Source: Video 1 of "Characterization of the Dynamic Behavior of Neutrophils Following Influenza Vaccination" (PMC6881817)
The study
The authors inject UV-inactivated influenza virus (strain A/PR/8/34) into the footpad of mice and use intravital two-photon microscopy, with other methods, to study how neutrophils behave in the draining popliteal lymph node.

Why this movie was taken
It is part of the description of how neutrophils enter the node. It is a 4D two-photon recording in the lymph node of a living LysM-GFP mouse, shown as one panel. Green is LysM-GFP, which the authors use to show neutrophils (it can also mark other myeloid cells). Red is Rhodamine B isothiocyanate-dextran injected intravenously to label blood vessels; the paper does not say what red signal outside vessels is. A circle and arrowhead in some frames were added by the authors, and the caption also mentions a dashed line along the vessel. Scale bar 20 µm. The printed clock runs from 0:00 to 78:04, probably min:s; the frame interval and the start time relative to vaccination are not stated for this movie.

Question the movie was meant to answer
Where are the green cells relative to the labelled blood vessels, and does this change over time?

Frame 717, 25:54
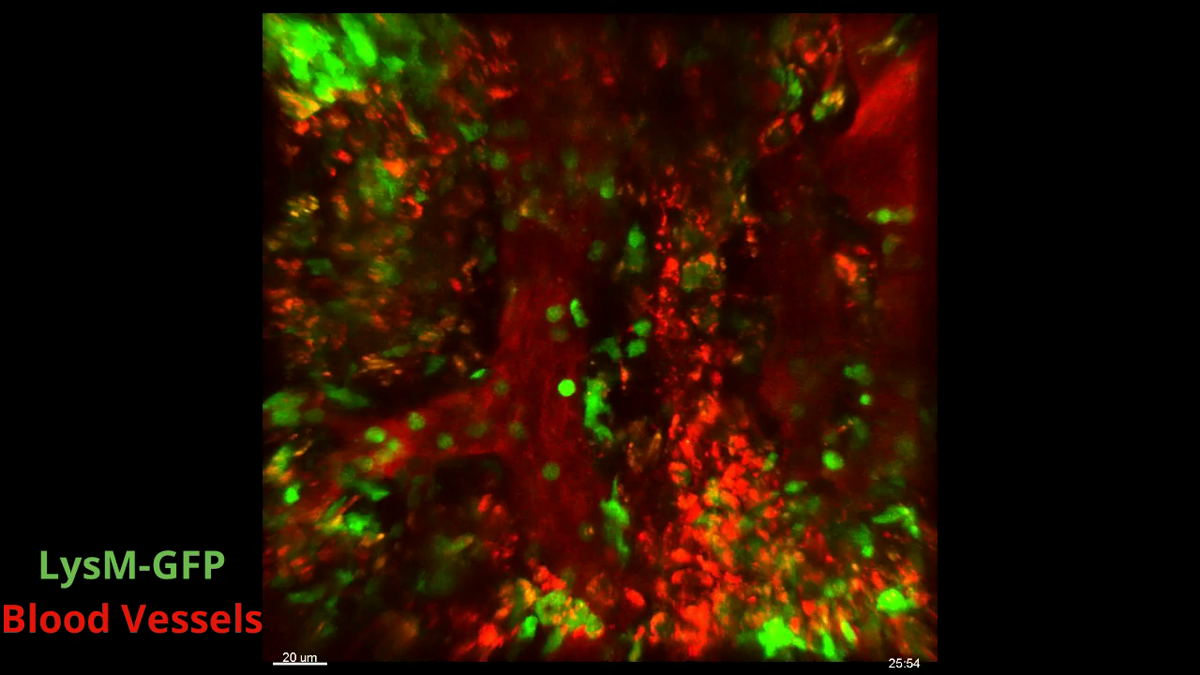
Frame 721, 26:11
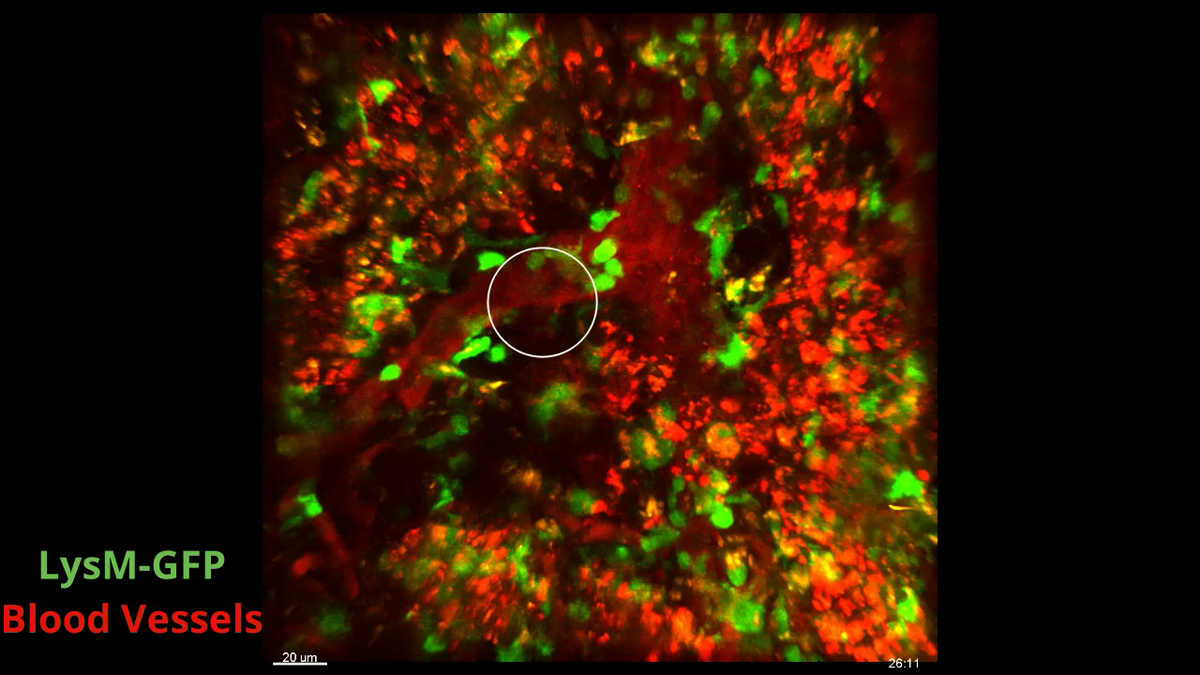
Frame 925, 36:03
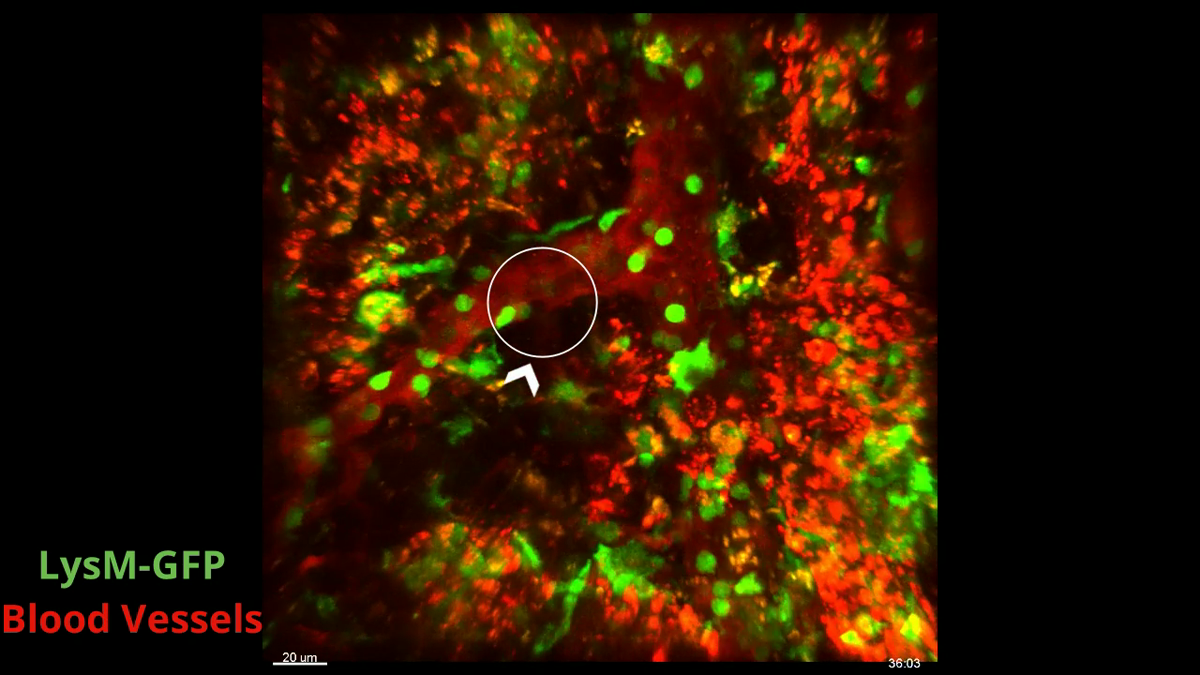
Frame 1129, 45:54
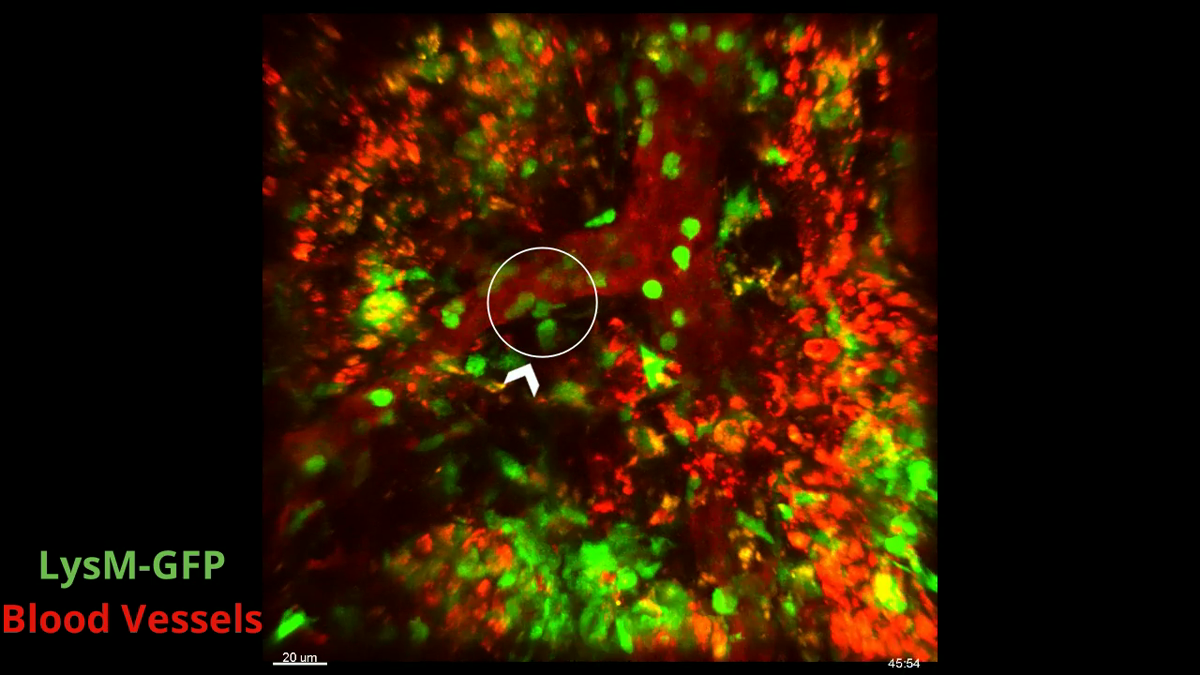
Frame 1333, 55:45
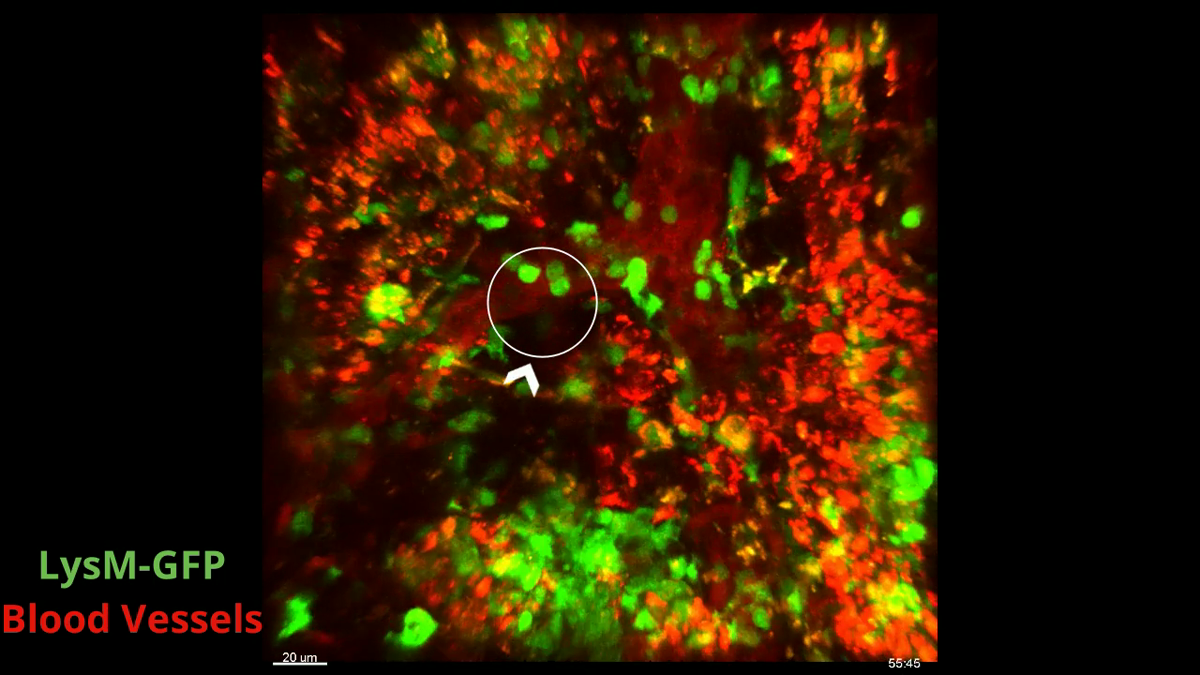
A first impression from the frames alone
A tip, neck and body sequence in about 70 s fits one neutrophil leaving the blood while four or five others bunch at the same spot. Seen: between 40:06 and 41:16 a GFP cell puts a dim tip past the lumen, shows a narrow neck, then lies free outside with a speck of dextran at its rear, while neighbours crowd the same spot. Known: diapedesis passes through such stages, and several leukocytes can use one endothelial site. Inferred: the group may be queuing at a loosened junction, and the speck could be plasma tracer carried through or membrane-bound dextran. It is the clearest probable exit in the movie, but the endothelium is unlabelled.

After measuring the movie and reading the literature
Neutrophils cluster and leave at one vessel spot
In one movie of a mouse lymph node after vaccination, one green cell, probably a neutrophil, appears to squeeze out of a blood vessel while four or five others crowd the same piece of wall; the authors had already marked this exit hotspot, and the red speck beside the cell was outside the vessel about two minutes before.

What could not be tested comes first. This is a projection without a wall label, so crossing, queuing and a loosened junction cannot be proved here, and only one cell, at one site, in one movie, shows the full sequence.

Neutrophils leave venules by pushing a front through the wall and drawing the body after it, and several often use one place. In the authors' circle, a dim tip lies past the dextran edge at 40:06 beneath a bright cell; over the next time points it grows, is joined back by a thin neck, and moves away by frame 1041. Thresholded GFP stays connected until the neck thins. GFP outside the edge carries tissue-like red (44-51, background 38-41) while luminal cells carry 72-91, at six of six time points; this favours cells lying beside the lumen, not over it. Four or five neighbours crowd the spot. The outside zone was 1% filled before, 36% for about ten minutes, then 4%; the adjoining flank stayed below 5%. I could not show that the spot is unique along the whole vessel.

Two parts of the reading need correction. The red speck is outside the vessel 1.7-2.3 minutes before the tip, drifts along the wall, touches the crossing cell at 1021-1041, and stays when the cell has gone. It was not carried out by that cell; a dextran-laden particle or GFP-negative phagocyte is the simplest inference. And the 'queue' is not simply in the blood: part of the cluster already lies past the dextran edge, as would cells held in the wall, described in cremaster venules. Masked dextran haze rose by three grey levels at the site and two in the flank, which gives no clear local leak and cannot exclude a small one.

The source paper makes the main point. Its legend names 'a hotspot where neutrophils accumulate during extravasation', and Figure 1G at 3:40:41 shows the cluster at the arrowhead, probably in this very window. It does not describe the stages or the speck. Nearest other work is on neutrophil hotspots in cremaster and lymphocyte hot spots in lymph-node venules. Three other movies could not test repetition; two incomplete outward chains follow at the same spot. One later cell may slide back into the lumen, or only move under thicker vessel; the original z-stack would decide.

Overall: one probable, ordinary exit at a hotspot already reported. Low novelty.

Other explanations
1) Overlap of cells at different depths without crossing. For: projection only; red haze and a notch at the site suggest wall at more than one depth. Against: ordered sequence, zone empty for over 10 min before, tissue-like red in the outer GFP. About 0.15-0.2.
2) Perivascular GFP cell sends a process to the wall and withdraws. For: a GFP group lies below-left throughout. Against: tip separate from it at 1009. Within rival 1's share.
3) Plasma tracer carried through with the cell. Against: speck outside 1.7-2.3 min earlier and separate after. For: it touches the cell at 1021-1041. About 0.03.
4) Loosened leaky junction with a queue. For: site haze rose by 3 grey levels at the crossing. Against: flank rose by 2, and the site then fell. No positive control for diffuse leak; undecided and unsupported.
5) Neighbours held within the wall rather than queuing in blood. For: many lie partly past the edge for minutes; known stage in PMC6456621. Against: no sheath label. About 0.5, compatible with the best explanation.

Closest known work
Nearest: PMC6881817 (source, opened): same hotspot and probably same minute; it lacks the stages and the speck.
PMC6456621 (passages opened): two-photon LysM-GFP, 70 kDa dextran, cremaster; hotspot means at least three consecutive neutrophils; cells may stay between endothelium and basement membrane over 20 min; EM shows two or three at one pericyte-sheath site. Same behaviour, other tissue and stimulus.
PMC9715433 (passages opened): popliteal HEV, stepwise crossing and hot spots of T and B cells; same vessel type, other cells.
PMC9672103 (passages opened): neutrophil hotspots near perivascular mast cells in cremaster and ear skin.
PMC10503216 (passages opened): ICAM2 and hotspots in endothelial monolayers.
PMC4737874 (abstract only): diapedesis pores without leak.
Left as new: only the frame-by-frame description of 1 exit, and the note that the speck was already outside; no new principle.

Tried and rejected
Speck as carried tracer: rejected by track. First speck track latched on to the vessel edge before 973 and another object from 1057; redone in a check. Local leak: first test unmasked, redone with GFP and speck masked, small non-local rise only. Wall detection failed left of x=525 and right of x=583, so a fixed mask was used. A whole-vessel survey of wall bins was invalid as a control because the mask merged vessel with red tissue (204,176 px); some other bins also rose during the burst (e.g. (640,320) 0.038 to 0.150), so uniqueness along the whole vessel is not shown, only against the adjoining flank. GFP mass balance not usable (saturation, overlap). Control movies do not resolve crossings.

